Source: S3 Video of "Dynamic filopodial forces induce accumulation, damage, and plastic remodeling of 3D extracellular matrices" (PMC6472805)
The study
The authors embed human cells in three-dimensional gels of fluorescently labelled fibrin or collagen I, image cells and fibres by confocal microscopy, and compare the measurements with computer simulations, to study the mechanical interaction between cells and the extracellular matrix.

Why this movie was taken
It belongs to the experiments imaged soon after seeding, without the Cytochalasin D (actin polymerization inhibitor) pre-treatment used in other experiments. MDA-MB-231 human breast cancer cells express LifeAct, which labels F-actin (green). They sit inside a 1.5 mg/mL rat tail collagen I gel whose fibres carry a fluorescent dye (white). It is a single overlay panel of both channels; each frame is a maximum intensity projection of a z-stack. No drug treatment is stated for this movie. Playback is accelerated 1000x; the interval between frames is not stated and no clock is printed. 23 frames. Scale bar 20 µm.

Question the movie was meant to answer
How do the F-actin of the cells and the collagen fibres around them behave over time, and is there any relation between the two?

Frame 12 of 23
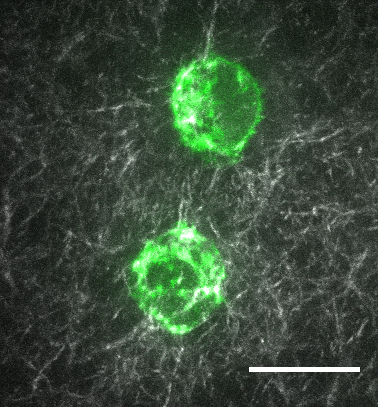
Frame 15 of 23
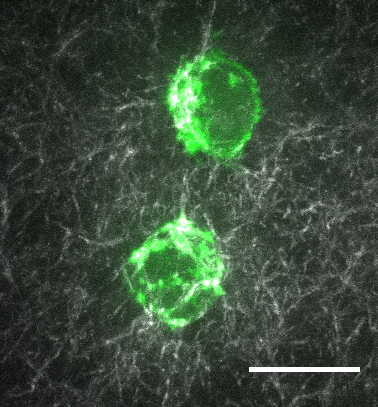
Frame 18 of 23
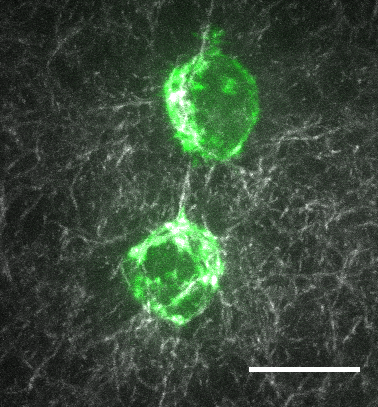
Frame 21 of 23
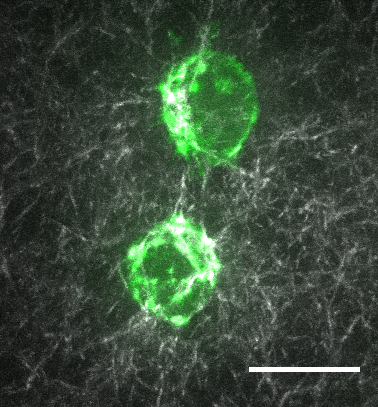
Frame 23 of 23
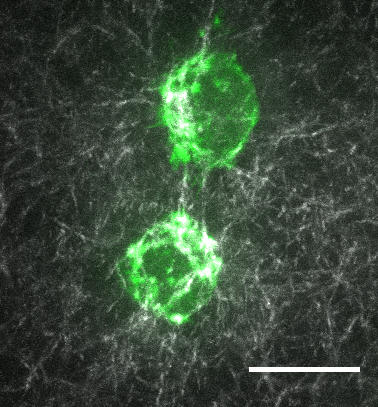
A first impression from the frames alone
One near-continuous collagen-actin line seems to run through both cells. Seen: from about frame 17 the far-side fibre runs into the dense collagen band on the upper flank. That band ends near the top of the intercellular strand, and the strand meets the lower apex, from which a bright band continues along the dark zone. Inference: the upper cell may be polarized along a tangential tension line instead of toward its neighbour, which would explain an actin-rich side that faces sideways. The two cells could then act as in-line contractile elements on one fibre tract. Known: stress in fibrous gels concentrates along aligned tracts. Projection could create the continuity.

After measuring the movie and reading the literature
Two collagen bands line up but stay unjoined
In this one pair of breast cancer cells, bright collagen bands at the two cells point at each other in flattened images, but the spot where they would join is no brighter than the surrounding gel, so one continuous line through both cells is not shown.

First, what is missing. The claim needs three things: an unbroken flank-strand joint, the same depth, and shared load. The joint was tested and came out against it. Depth and load cannot be tested in a maximum projection. Everything below concerns one pair of cells.

The first reader saw one line of collagen and actin from a fibre above the upper cell, down its bright flank, across the gap and into the lower cell. The pieces are real. Collagen alone shows the far-side fibre, a thick flank band, a vertical strand, a bright lower apex and a band to its right. But the fibre does not join the flank at frame 17; it lies there in frame 1. What comes later is accumulation: flank collagen rises from 68 to 110-123 while the opposite side hardly changes.

The middle joint is the problem. In frames 16-23 collagen falls to background between band and strand, and routes to other fibres are as good in most frames. S2 Video shows the same field flipped vertically: its frames match S3 in order (r 0.12-0.21, nulls 0.06-0.11), and its 120 s step implies that S3 spans about 44 minutes (inference). There I compared the gap with parallel corridors. It was never brightest at 16 time points; its best rank was 8 of 32 by mean and 6 of 32 by weakest point. The same measure put the strand and flank band first by mean at all 7 points tried. What does favour the reader is that band and strand stay collinear within 4 pixels throughout, with a faint link visible near S2 frame 34. My earlier idea that the strand swings into line is withdrawn.

The tension interpretation is not supported. The flank is already actin-rich at frame 1, as is the side facing the neighbour, and the left/right contrast then falls. The line therefore did not create the polarity during the movie, though a fibre taut beforehand remains possible. The far-side fibre and lower apex both approach the upper cell, but two cells pulling separately would do this, and drift is uneven. The fluctuation test failed its positive control.

The ordinary account is enough: collagen recruited at each cell, as the paper argues and prints for this field in Fig 3E, plus a bundle between neighbours, published for rounded MDA-MB-231 pairs at the same collagen concentration (PMC5635002). What remains is a collinearity in one pair. A z-stack trace of the joint would settle continuity; cutting the strand and measuring recoil of the far-side fibre would settle load.

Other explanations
(a) One tension tract through both cells: about 8%. Tests needed: z-stack continuity and laser cut with recoil; neither can be run here. For: collinearity; far-side fibre (+20 px relative to drift) and lower apex (-10.5 px) both approach the upper cell. Against: separate contraction gives the same motion; the joint is at background; the strand moved only +1.1 px net; controls drift by different amounts. The step-to-step test is uninformative: far-apex r 0.19 within the control range -0.20 to 0.47, and the strand-apex positive control failed (r -0.10).
(b) Chance overlap of flank and strand at different depths: about 12%. For: projection only. Against: the two stay collinear for the S2 time points measured, which fits attachment but also two slowly moving objects.
(c) Polarity caused during the movie by a tangential tension line: disfavoured. Left/right LifeAct contrast is highest at f1 (127/83) and falls (85/73), though G-R underestimates actin under saturated collagen. A fibre taut before f1 cannot be excluded.
(d) Display artefact: excluded for the segments; R and B identical, stable background.

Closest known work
Nearest: PMC5635002 (opened, passages): rounded MDA-MB-231 pairs in 1.5 mg/mL collagen make dense aligned bundles between them, also between multiple pairs. Same cells, gel and strand. Left over here: only the collinearity with a collagen-loaded flank and a far-side fibre in one pair, without a demonstrated joint.
PMC11244807 (opened, passages): simulated tethers between contracting cells; same kind of band, no actin.
PMC10400639 (opened, passages): force coupling of cell pairs in fibrin from remodelling fluctuations, even without visible bands; a proper form of the test that failed here.
PMC3972096 (opened, passages): actin-collagen co-alignment in epithelial ducts over days.
PMC2711623, PMC9280074, PMC10797481: not opened, abstracts only: force transmission through fibrous matrix.

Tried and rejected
My own earlier claim that the strand swings into line by S2 f31-34 is withdrawn: it is in line within 4 px at all 16 points from f13. The corridor excess I first cited (mean z 1.21-1.58 at f31-34) is also dropped: it used rows containing the strand and a free path, already exceeded null at f16 and f22-28 through a detour along the right-hand fibres, and vanished in the gap-only test.
Onset at f17 rejected. S2 as replicate rejected. Fluctuation correlation rejected: positive control failed. A check null maxima after f38 (3.6-4.6) are attributed to the drawn overlay; late a check ranks may share that problem, but the f13-f34 ranks also fail. Uniform drift correction not trusted (dy -6 to -17, dx -10 to -26 px). A check returned nothing and was redone as a check.

